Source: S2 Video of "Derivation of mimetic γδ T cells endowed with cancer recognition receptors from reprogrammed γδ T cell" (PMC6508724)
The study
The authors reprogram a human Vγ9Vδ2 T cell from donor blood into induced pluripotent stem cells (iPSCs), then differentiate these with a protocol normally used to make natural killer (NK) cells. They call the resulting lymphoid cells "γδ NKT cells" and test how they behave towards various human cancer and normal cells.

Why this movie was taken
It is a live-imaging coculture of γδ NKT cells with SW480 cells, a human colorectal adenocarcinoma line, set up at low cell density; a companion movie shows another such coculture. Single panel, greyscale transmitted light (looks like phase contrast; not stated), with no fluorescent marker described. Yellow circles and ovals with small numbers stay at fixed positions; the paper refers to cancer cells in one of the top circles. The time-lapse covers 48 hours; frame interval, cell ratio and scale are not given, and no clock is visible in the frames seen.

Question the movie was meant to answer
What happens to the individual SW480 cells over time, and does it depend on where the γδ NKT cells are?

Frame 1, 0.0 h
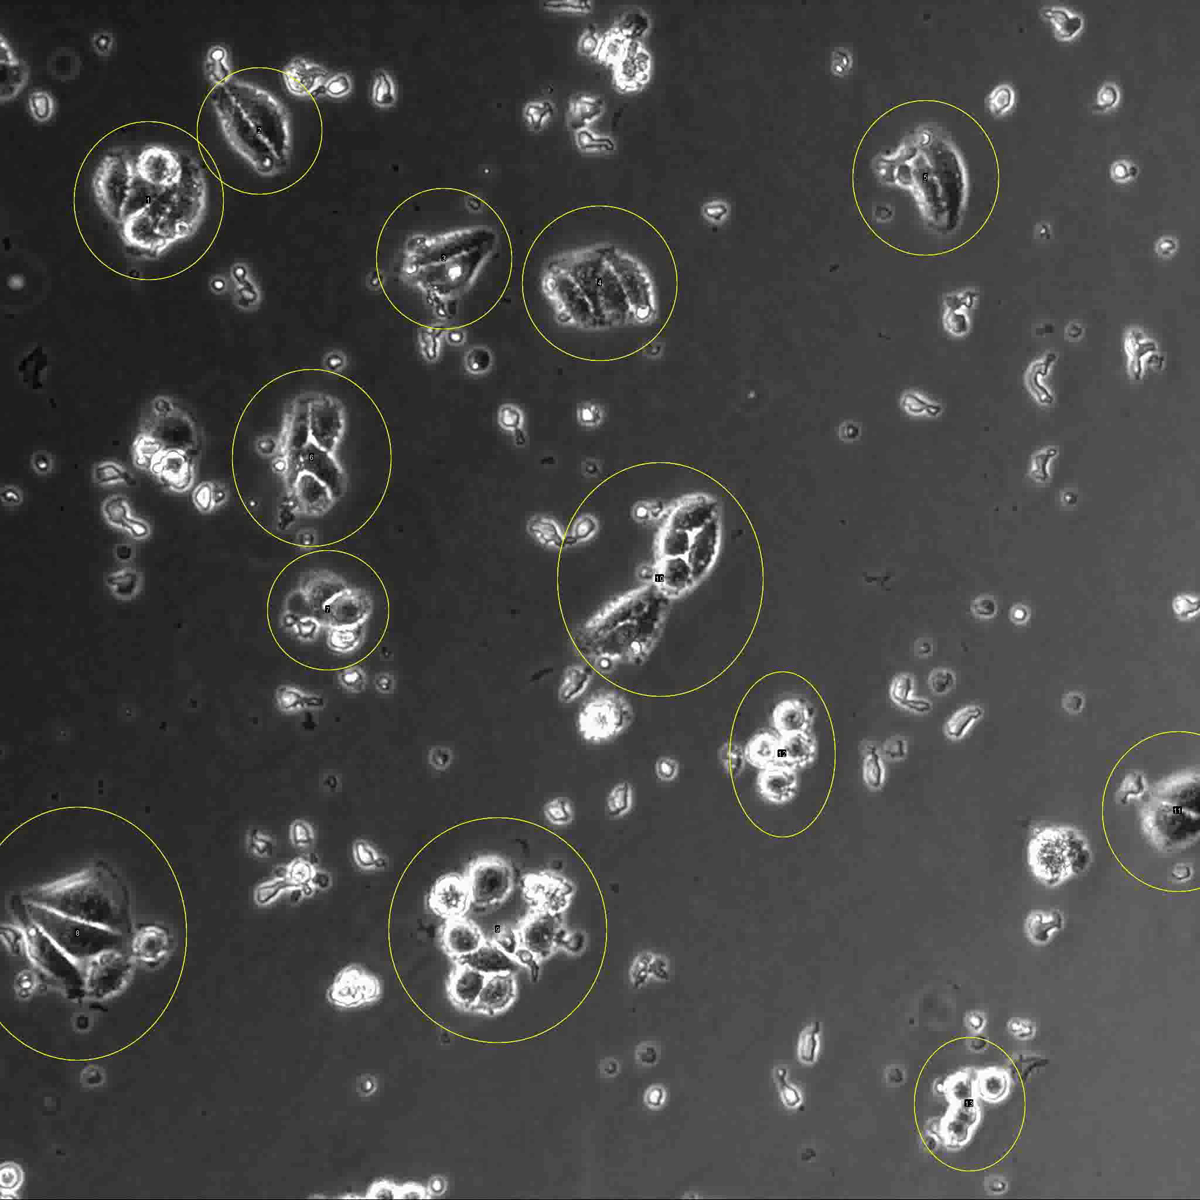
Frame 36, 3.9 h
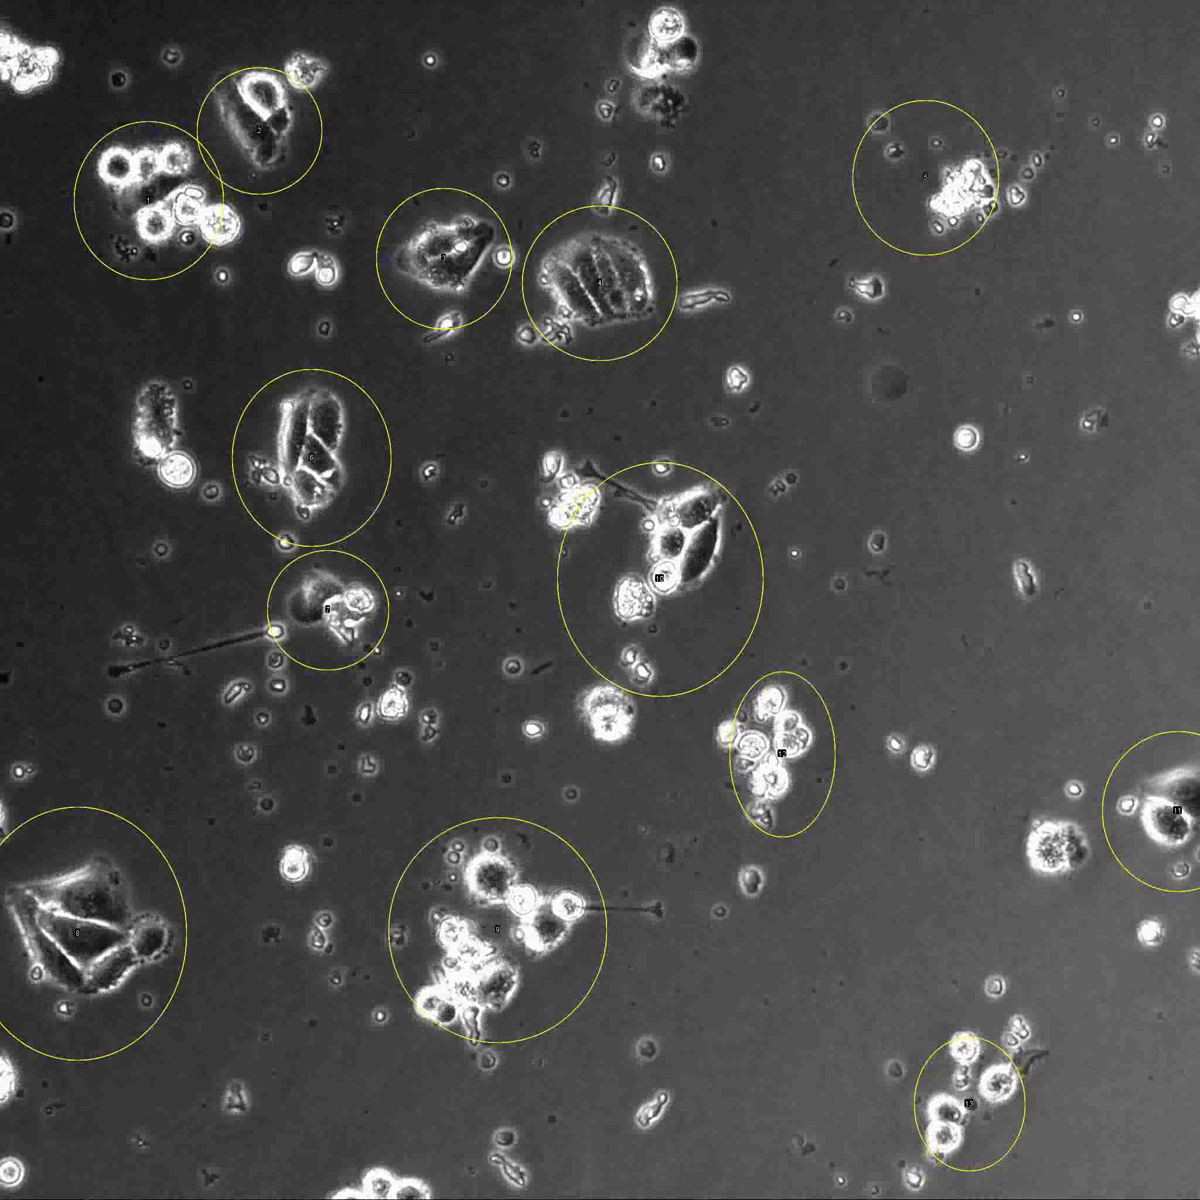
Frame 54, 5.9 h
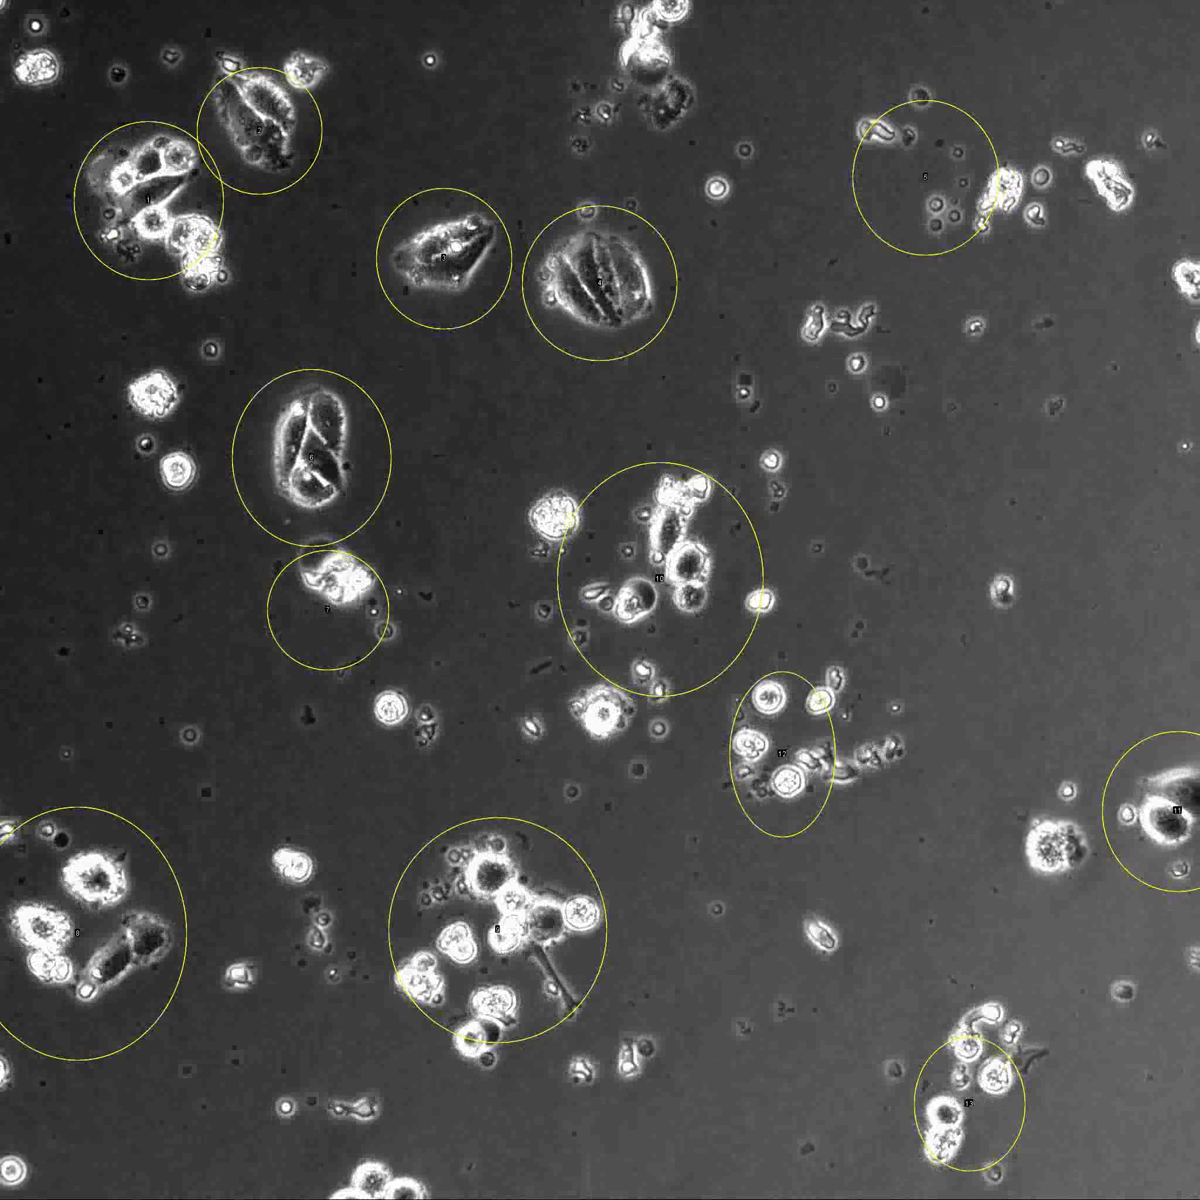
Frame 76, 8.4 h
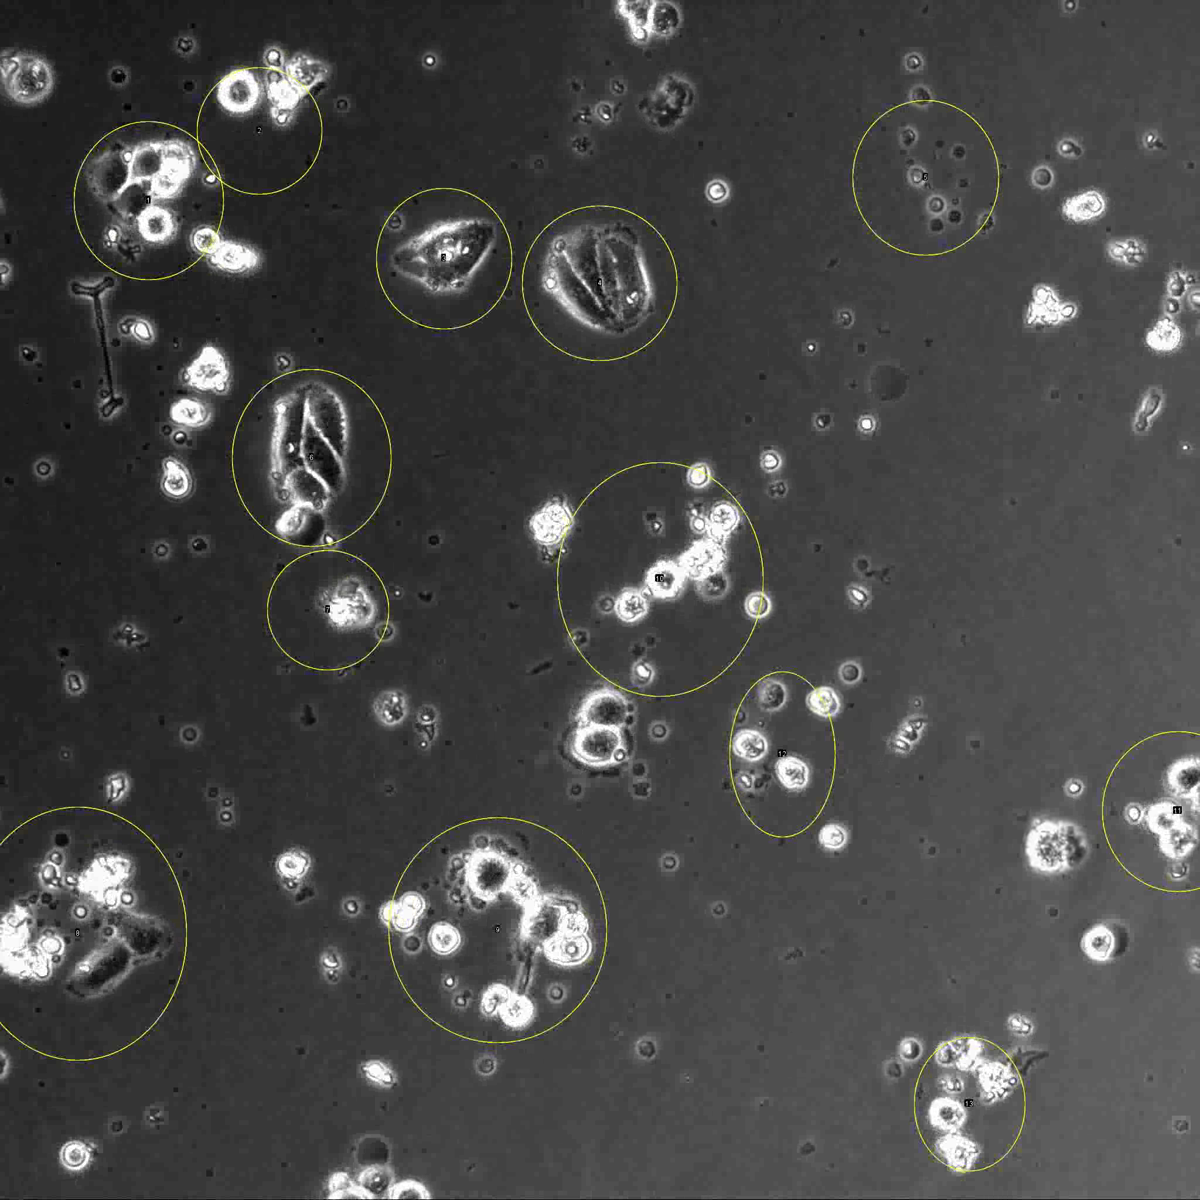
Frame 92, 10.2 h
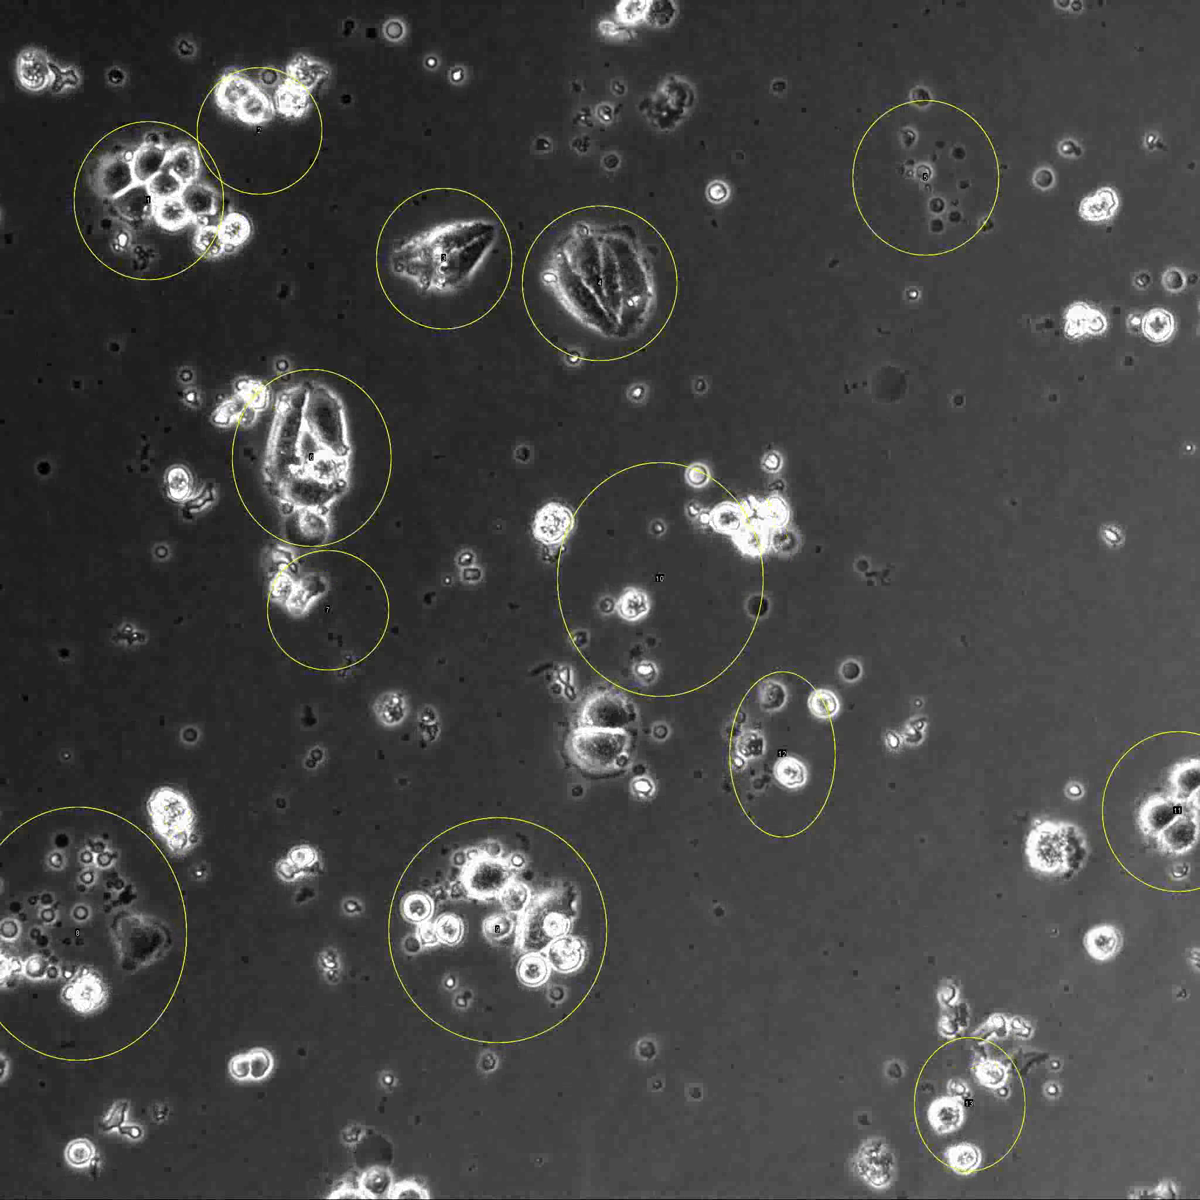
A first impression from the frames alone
Small motile cells change from short crawling shapes to very long, footed dumbbells. Seen: at the start small cells are mostly short, bent or teardrop shaped. Long thin forms with feet appear from about 3-4 h, stand free near island 6 at 8.1-8.4 h, and recur until about 45 h, spanning several cell diameters. Meanwhile few short crawling cells remain. Inference: a subset of effectors may switch to a strongly adhesive mode with failed rear release, after activation, on matrix left by tumour cells, or as survivors of a mixed population. A dumbbell could also be two daughters joined by a persistent bridge. The background does not predict this shape.

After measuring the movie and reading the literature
Small killer-like cells stretch long, then collapse
In both movies some small unlabelled lymphocyte-like cells stretch into very long two-footed dumbbells that vanish within about ten minutes (7 of 7 events followed); this is present from the first hour and is not a late, permanent change of cell type.

The tests that would prove cause or identity are missing: there is no effector-only movie, no label and no perturbation, and true frames are about 9.6 minutes apart because 129 of 431 repeat their predecessor. What follows is about shape and timing.

The dumbbells are real. Small cells draw out into thin dark shafts with feet, some forked. Three measured events grow from about 75 to 230 px, 110 to 200 px and 165 to 350 px, against 20-25 px for a compact small cell. They also occur in the one companion movie.

The proposed history is not right. A footed shaft is present at frames 4-6 and a free dumbbell grows at frames 9-15, before 1.6 h; in the companion movie one is there in the first frame. Nor is it lasting: in 7 of 7 hand-picked events the shaft is gone by the next unique frame. A compact cell is left near the line in 4 of 7, and shafts on a different axis before or after are seen in 2 of 7. Identity across those gaps is inferred.

Frequency is uncertain. My unblinded counts are about 10 shafts in 6 early frames, 1 in 3 at 8-12 h and 27 in 10 after 16 h: at most a noisy rise. Short moving objects fall from 21 to 4 per frame while static small ones rise from 14 to 49, so dumbbells stand out later partly because other roamers die, stop or cluster. That decline does not repeat in the companion movie, where movers dip to 10 and then stay at 10-16.

On how they form, both feet move outward in 2 of 3 measured events, but one of these has a cluster over its middle and the other shifts axis; in the third, one foot stays put as ordinary failed rear release predicts. Two competing fronts are suggested, not shown. Adhesion, contractility, activation and target dependence are untested. Fig 3o, an effector preparation without tumour cells, contains a straight process about 80 um long that may be the same form.

The paper uses the videos for killing and target growth, and passages read do not mention this shape; Fig 5 shows killing only. The nearest opened paper describes calpain-blocked T cells that elongate and release (PMC2994845). What is left is a reversible footed form in an undrugged iPSC-derived coculture: a new case of a known kind.

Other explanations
1. Failed rear release of a one-fronted cell. For: C (1 of 3), and the T-cell phenotype on calpain block (PMC2994845). Against: A and B, each with the cautions above. About 35% as the sole account.
2. Late induction by tumour-left matrix, killing or activation. For: about 2.7 shafts per frame after 16 h v 1.7 early. Against: early onset in both movies, near zero at 8-12 h; targets are present from the start, so rapid target-induced onset is not excluded. Fig 3o, a preparation shown without tumour cells, has at least one straight dark process about 80 um long, not provably a cell. About 10% as cause of onset; about 30% as modulator of frequency.
3. Daughters joined by a bridge. Against: shafts grow from what looks like one compact cell and several carry one bright body. Nuclei unseen; about 5%.
4. SW480 or carried-over OP9 stroma. Against: compact form far smaller than SW480 and changes within 10-20 min. No label; about 5%.
5. Survival/selection of one fraction (product 60% CD3+, 39% CD3- at d47, Fig 3m). Not testable; about 20% as a contributor. The fall in short movers in S2 fits; its absence in S1 speaks against generality.
6. Imaging or flow artefact: varied orientation, moving feet, two movies; under 2%.

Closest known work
Nearest, opened: PMC2994845. Calpain- or Ca-channel-inhibited human T cells on ICAM-1 elongate because LFA-1 rear adhesions do not let go, then rupture and release. Same: thin long extension, sudden release. Left as new: no inhibitor, iPSC-derived coculture, feet at both ends, and suggested (2 of 3) two-ended growth.
PMC9630475 (opened): H. pylori-infected or blebbistatin/Y-27632-treated neutrophils highly elongated by uropod retraction defect. Other cell type, one-fronted in a gradient.
PMC11213520 (opened passages): primary NK cells switch between shape/migration behaviours; no footed dumbbell in passages read.
PMC5785702 (opened passages): same group's iPSC-NK cells, "typical morphology".
Abstract openings only: PMC4961740, PMC2808253, PMC4136924, PMC3428288. DOCK8-loss elongation is a memory lead; a check returned no primary paper. The search was limited.

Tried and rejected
Oriented dark-ridge detector: many hits on tumour edges, including frame 1; dropped. First full count printed no results; redone smaller. Elongated-object filter: 190 candidates, 48 after static removal, about half true shafts by eye; weak support only. S1 automatic counts have the same weakness and no gallery check. Late onset and lasting switch rejected from early frames and 7 of 7 collapses. Event choice was not random: clear, isolated shafts were favoured.

